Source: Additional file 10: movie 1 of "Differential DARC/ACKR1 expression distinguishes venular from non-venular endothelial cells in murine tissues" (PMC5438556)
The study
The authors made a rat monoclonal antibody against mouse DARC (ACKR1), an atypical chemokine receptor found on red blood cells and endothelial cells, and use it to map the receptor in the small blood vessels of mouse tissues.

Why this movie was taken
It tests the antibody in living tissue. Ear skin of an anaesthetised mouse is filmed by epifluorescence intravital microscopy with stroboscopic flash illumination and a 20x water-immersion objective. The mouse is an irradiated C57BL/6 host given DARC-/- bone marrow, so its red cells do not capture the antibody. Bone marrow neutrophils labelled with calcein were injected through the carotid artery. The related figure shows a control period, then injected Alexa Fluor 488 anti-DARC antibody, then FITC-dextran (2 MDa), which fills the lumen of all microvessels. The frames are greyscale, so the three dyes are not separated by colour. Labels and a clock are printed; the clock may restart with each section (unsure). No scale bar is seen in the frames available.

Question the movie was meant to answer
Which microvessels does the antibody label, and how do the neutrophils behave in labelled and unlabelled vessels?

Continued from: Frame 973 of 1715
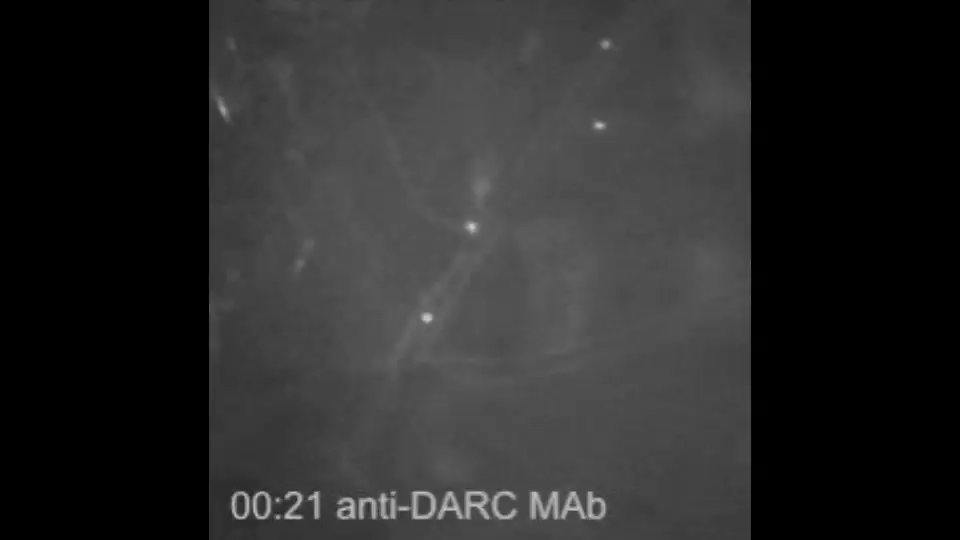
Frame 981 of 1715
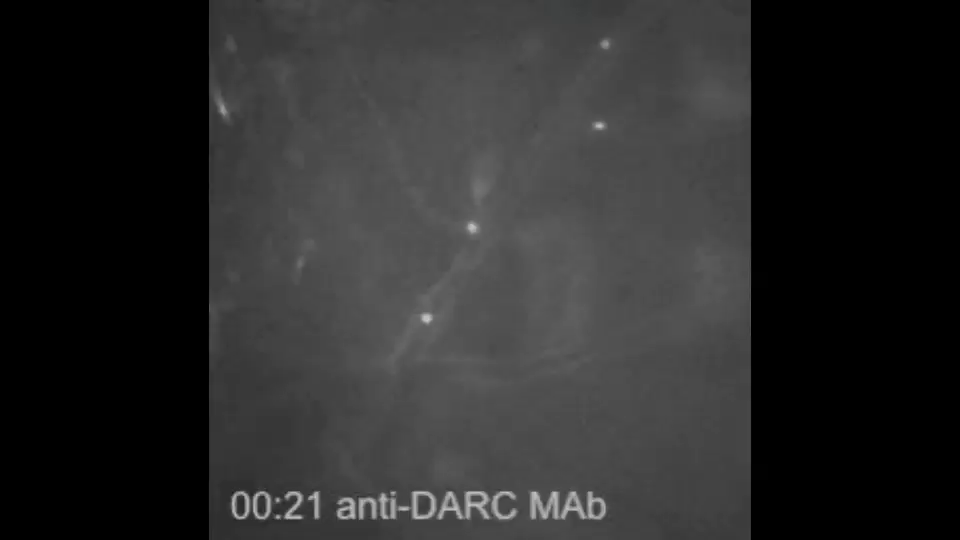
The venule wall keeps its grip on all four neutrophils in view, and none visibly moves in about a third of a second. A cell rolling at the earlier baseline pace would have covered roughly a third of its diameter. The round cell in the main venule and the one at the branch mouth are therefore at least pausing, but the interval is too short to tell long-lived selectin bonds from integrin arrest. The two upstream cells also hold, adding little to the case for their firm arrest.

Anti-DARC label still outlines the venule and its lower tributary, whose two walls can be seen on either side of a darker lumen. This agrees with DARC being displayed along connected venular endothelium. The walls and the thin line leading into the small branch sharpen and fade from moment to moment without a lasting gain, so this is probably focus or compression rather than antibody binding or leaving.

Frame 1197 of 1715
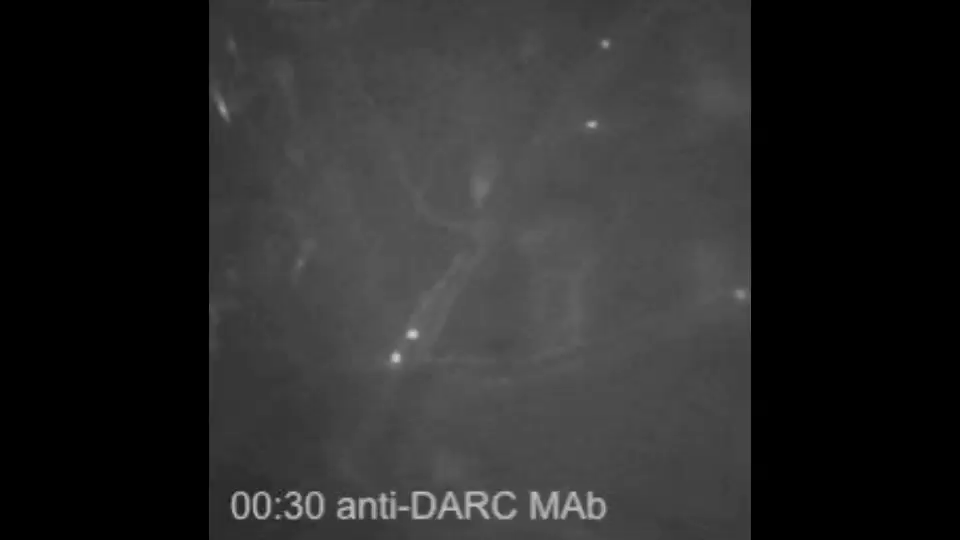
The labelled venule keeps releasing and recapturing neutrophils, so their grip is reversible. The round cell there resumes creeping at roughly a third to half a diameter per second. A newcomer lingers for about a second at the top of the upstream vessel, then runs past the junction at about twenty diameters per second and brakes within a fraction of a second beside the round cell. Two cells then sit close together; overlap hides whether it stopped behind the roller or passed a stalled roller. Fast travel followed by slowing fits selectin recapture.

The branch-mouth cell holds until just before 28 s, then breaks away and is swept down the venule at tens of diameters per second to the pair. Two cells remain, so one of the three was carried on. This argues against firm integrin arrest at the branch mouth. The thin curved line into that branch remains after it leaves, so it is not glow from the cell and supports anti-DARC label in a small tributary.

Other neutrophils cross the lower labelled tributary at about a hundred diameters per second without slowing, and one shows in a single view away from any outlined vessel, as expected of free flow in an unlabelled one. The upstream cell stays fixed, now for about 30 seconds, while the side-branch cell slips about one diameter. The wall label persists without clear brightening.

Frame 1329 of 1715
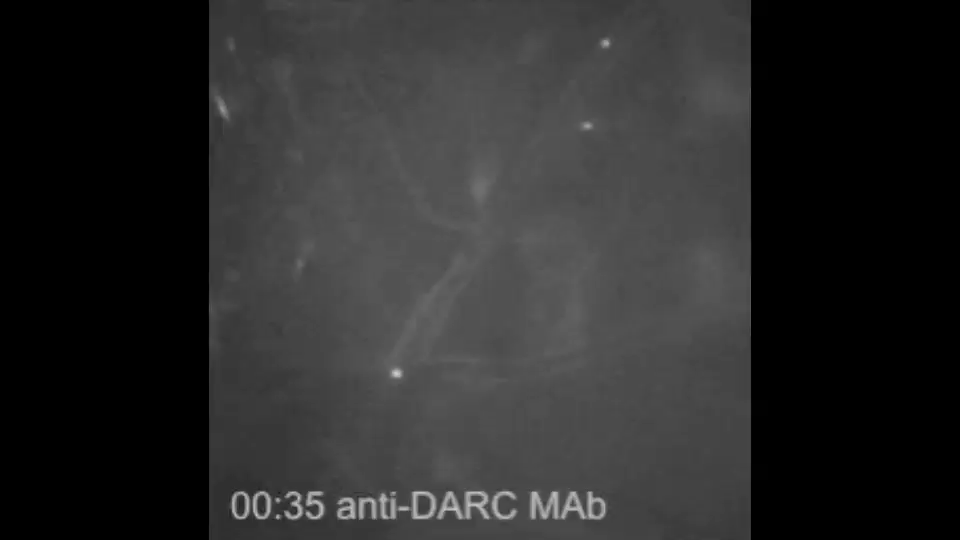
The labelled tributary now catches passing neutrophils in full view. One crosses it at about a hundred diameters per second, then within a tenth to a fifth of a second slows to about two diameters per second. It creeps for about a second near the junction before being swept off. Two more follow at about 32 s; one flows straight through and the other is braked at almost the same place, creeping at under one diameter per second for more than a second before it too is swept away. Such sudden braking in open flow fits selectin tethering, and the repeated site suggests a locally adhesive patch of endothelium or flow that presses cells to the wall there.

In the main venule, the leading cell of the pair detaches within half a second. Its partner, in the same stream, hardly moves for nearly two seconds, then rolls slowly, steps forward about two diameters and almost stops again. Clusters of selectin bonds failing and re-forming would do this, not integrin arrest.

The upstream cell remains fixed, now for about 36 seconds, strengthening the case for arrest. The side-branch cell slips another half diameter toward the venule and looks elongated, so squeezing or weak adhesion fits better than firm arrest.

Anti-DARC outlines persist, and the thin curved tributary can be followed farther upstream, but this visibility fluctuates and does not show new binding.

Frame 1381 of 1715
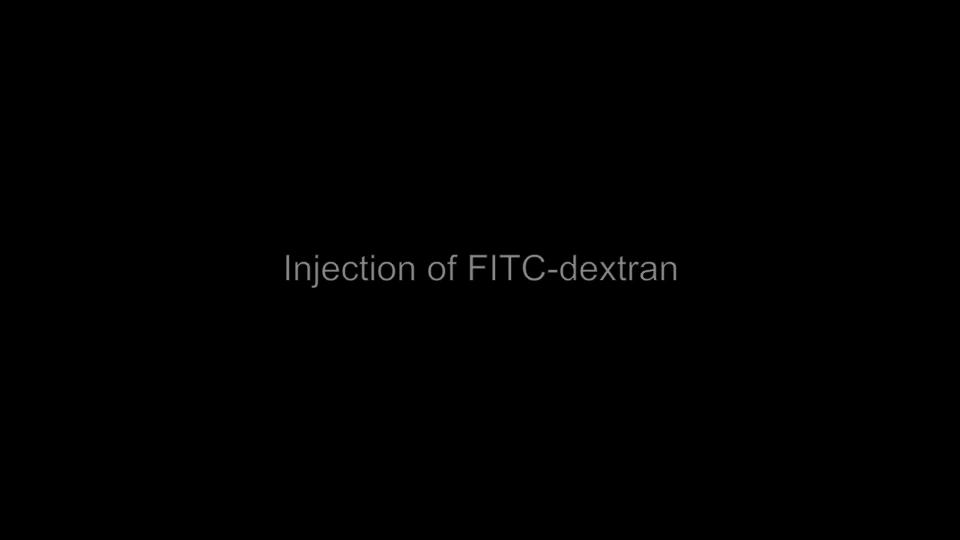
The movie now turns from where endothelial DARC is displayed to which vessels carry blood at all: the caption announces FITC-dextran, but no tissue is in view, so filling of the vessels and the fate of the neutrophils held at 35 seconds are not shown.

The antibody section alone could not identify unlabelled vessels, because a perfused capillary or arteriole without bound antibody is hard to see against the tissue. The 2 MDa dextran should travel in plasma through every open vessel, whatever its endothelium expresses. Vessels that fill without having shown wall label earlier would be candidates for DARC-poor segments, and their branching and flow direction could suggest whether they are arterioles or capillaries. Faint label or depth could also hide staining.

The dextran will probably outshine the antibody, so the comparison depends on the outlines already seen. It may also show whether the fixed upstream neutrophil sits in a vessel wide enough to favour adhesion over wedging.

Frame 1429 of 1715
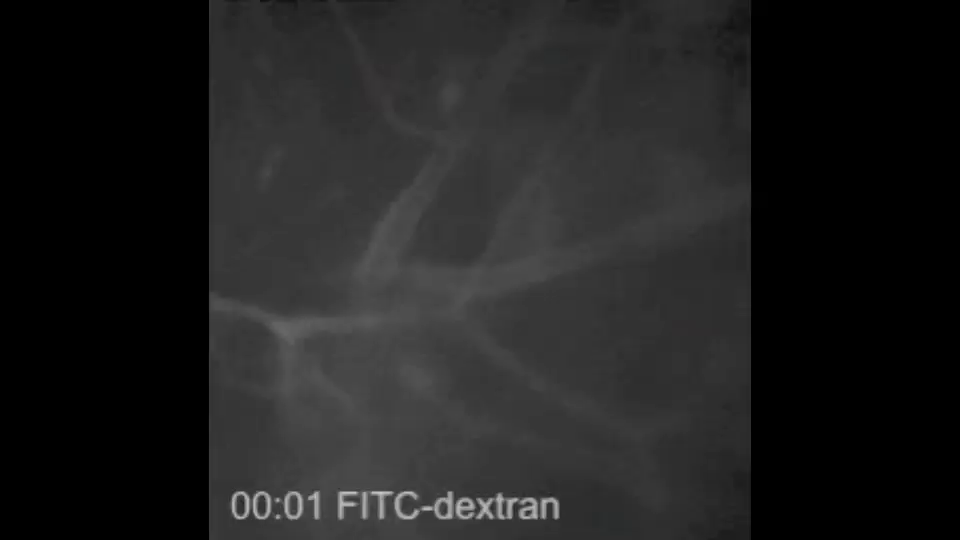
Plasma carrying FITC-dextran is now opening up the wider circulation to view. A slender branching vessel, not described in the antibody section, is already bright at clock zero. Over about a second, thin branches connecting with it become traceable, and only then does the broad tributary on the venular side change from darker than the tissue to brighter along its length. This order suggests that dextran spreads through an arteriole and its branches before reaching venules, although depth and overlapping vessels make the flow direction provisional. The slender vessel's position lay inside the antibody field and bore no outline there, so it is perfused but probably DARC-poor.

The labelled venule keeps its paired wall lines while its lumen begins to fill. That supports antibody on endothelial DARC, with plasma dextran now being added inside. The thin curved tributary remains connected to it.

No rolling neutrophil can be followed. The fixed spot beside the upstream vessel was present in the control section too, at the same place in the tissue, so it is probably autofluorescence rather than a held cell. The field has moved, and the site of the long-held neutrophil lies outside it.

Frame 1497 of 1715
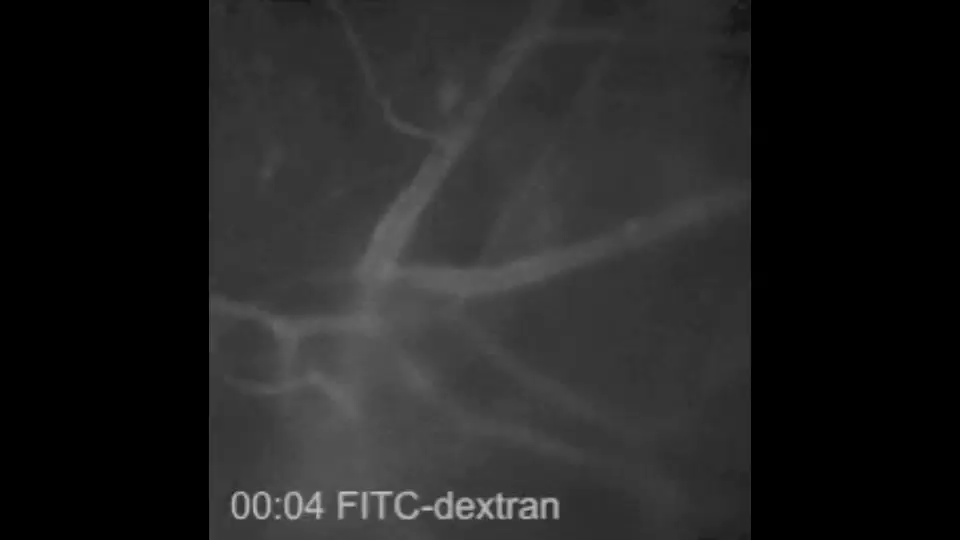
The dextran front is passing from the arterial to the venous side. Over about three seconds, the antibody-outlined venule and its broad tributary go from pale tubes with edges to evenly bright lumens. Meanwhile, the slender vessel that crosses the tributary fades, and the bright branching vessel that filled first dims slightly. Concentrated plasma dextran entering by arterioles, then diluting as it drains into venules, would do this. A focus shift may add to the fading but would not fill the venular lumens. The order strengthens the case that the early-filling vessels, with no antibody outline before, are DARC-poor arterioles or their branches.

The thin curved tributary remains continuous with the venule. Vessel edges stay sharp there, so the 2 MDa dextran shows no obvious leak.

A small bright spot sits at the wall of the broad tributary and shifts only slightly over more than a second. It may be a neutrophil held or rolling very slowly on endothelium that was outlined by anti-DARC, although the bright plasma lowers its contrast.

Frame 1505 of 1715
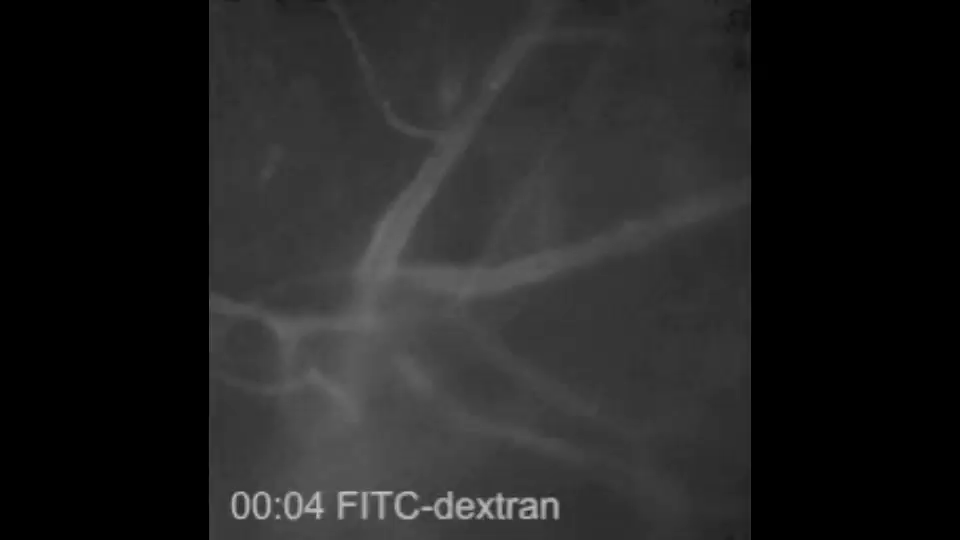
The circulation delivers what is probably a free-flowing neutrophil through the upstream labelled venule. A compact bright spot appears near its upper branch and lies well along the vessel toward the junction about a seventh of a second later. If this is one cell, it covered several of its own diameters, a speed of tens of diameters per second, far faster than the earlier rollers. Its direction again supports converging, venular flow, and its speed suggests that it is not tethered, so a DARC-bearing wall does not capture every passing cell. The spot shows little further movement at the very end, but that moment is too brief to establish a stop.

The small spot in the broad tributary keeps its place over about a quarter second, which rules out free flow but not slow rolling.

Dextran still fills the venules and the early-filling branches without obvious leak. The fine branches sharpen and blur together, so focus, rather than new perfusion, probably explains their changing visibility.

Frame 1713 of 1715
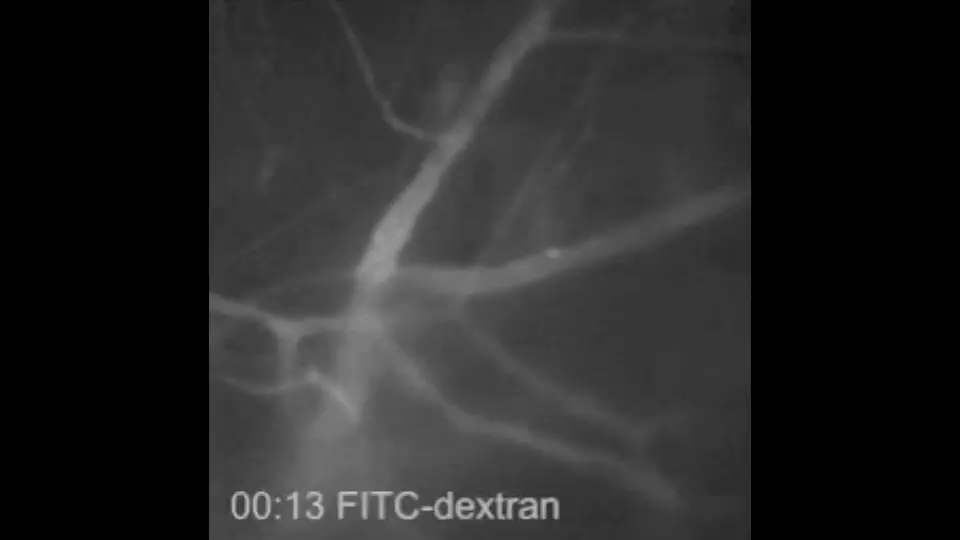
The venules keep filling with dextran while their endothelium still holds neutrophils. The spot at the wall of the broad tributary is probably a calcein-bright cell: it hardly moves until about 7 s, then from about 8 s rolls toward the junction at about two diameters per second on average, pausing once, and slows from 11 s to well under one. Its direction confirms converging, venular flow, and its uneven pace fits selectin rolling on a vessel outlined earlier by anti-DARC. The cell seen in the upstream venule runs on through the junction at tens of diameters per second without stopping, and another crosses the tributary at 7 s, so many cells pass labelled wall uncaptured.

The main venule brightens steadily, probably as more dextran-carrying plasma drains into it. Fine straight branches and two slender vessels beyond the junction are now traceable, though focus changes affect them. One fine branch coincides with the route along which a neutrophil raced, without any outline, before it stopped on the labelled branch. These vessels are perfused and probably DARC-poor. Vessel edges stay sharp, with no obvious leak.

Together, the sections place anti-DARC label on the venules where neutrophils roll, while the cell tracked through an unlabelled capillary moved fast. Bright dextran could hide others. Rolling preceded the antibody, so DARC marks these segments without being shown to cause capture.

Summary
Blood enters ear skin through arterioles and drains through converging venules, where endothelial adhesion molecules slow passing neutrophils. In the control section, two calcein-bright cells rolled along an unlabelled venule at about one diameter per second. After they overlapped, one sped up by 00:09 and was then recaptured, as expected from unstable selectin tethers, probably P-selectin. Another crossed the side branch at over a hundred diameters per second.

In the antibody section, paired wall lines were present from 00:00 and persisted to 00:35 without clear strengthening, best explained by antibody held on endothelial DARC. In the first second a neutrophil raced through an unlabelled capillary and stopped on entering a small labelled branch, where it stayed until just before 28 s. At about 18 s a roller broke loose and was recaptured after some seventeen diameters. After 30 s, two free-flowing cells were braked in the labelled tributary at nearly the same place. Another cell held upstream for about 36 s.

In the dextran section, a slender branching vessel was bright at 00:00, and the venules filled over the following seconds, supporting arteriole-to-venule flow. A neutrophil that had hardly moved in the broad tributary rolled from about 8 s, slowing after 11 s. The field had moved, placing the long-held cell's site outside it, so its fate is unknown; the fixed glow left beside the venule was there in the control and is probably autofluorescence.

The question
The movie answers this in large part. Anti-DARC outlines the main venule, its broad tributary and a thin curved branch (frames 709 and 1329), all absent as labelled walls in the control (frame 345). This agrees with venule-restricted DARC in mouse cremaster muscle (PMC6303217). Dextran then reveals slender branching vessels that showed no such outline (frame 1713), including an early-filling vessel, probably an arteriole, that lay within the antibody field, and the fine capillary the fast neutrophil had used. Neutrophils are caught, roll, pause and detach in labelled venules, although many pass uncaptured. In unlabelled vessels the one cell tracked moved at tens of diameters per second. One exception is uncertain: a cell crept about three diameters over the whole antibody section in a side branch with no clear outline. Few cells were seen, and dextran or weak focus may hide others. Rolling preceded antibody, so DARC marks these segments without being shown to cause capture.

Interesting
First, neutrophils twice accelerated after overlapping: in the control section and at about 10 to 11 s with antibody. Contact or altered local flow may break tethers. Confidence is low, because overlap in a single view does not prove contact. High-speed confocal imaging of many encounters, compared with solitary cells, would test this.

Second, DARC label extends into a thin curved tributary, and a neutrophil that raced through an unlabelled capillary stopped within a fraction of a second of reaching it. Adhesion may begin where capillary gives way to DARC-bearing venule. Confidence is high for the stop, moderate for the label boundary and low for the cause, since flow and vessel width also change there. Whole-mount confocal staining with arteriolar and venular markers, plus selectin blockade, would test it.

Third, one neutrophil stayed fixed for about 36 s while others rolled nearby. This could be integrin-mediated arrest on a local chemokine patch, or lodging. Confidence is moderate that it was a held cell, because its site lies outside the control and dextran fields and a fixed tissue glow cannot be excluded, and low about the cause. Integrin blockade, longer imaging, isotype antibody and DARC-/- hosts would separate adhesion from lodging and test roles for DARC or the antibody.

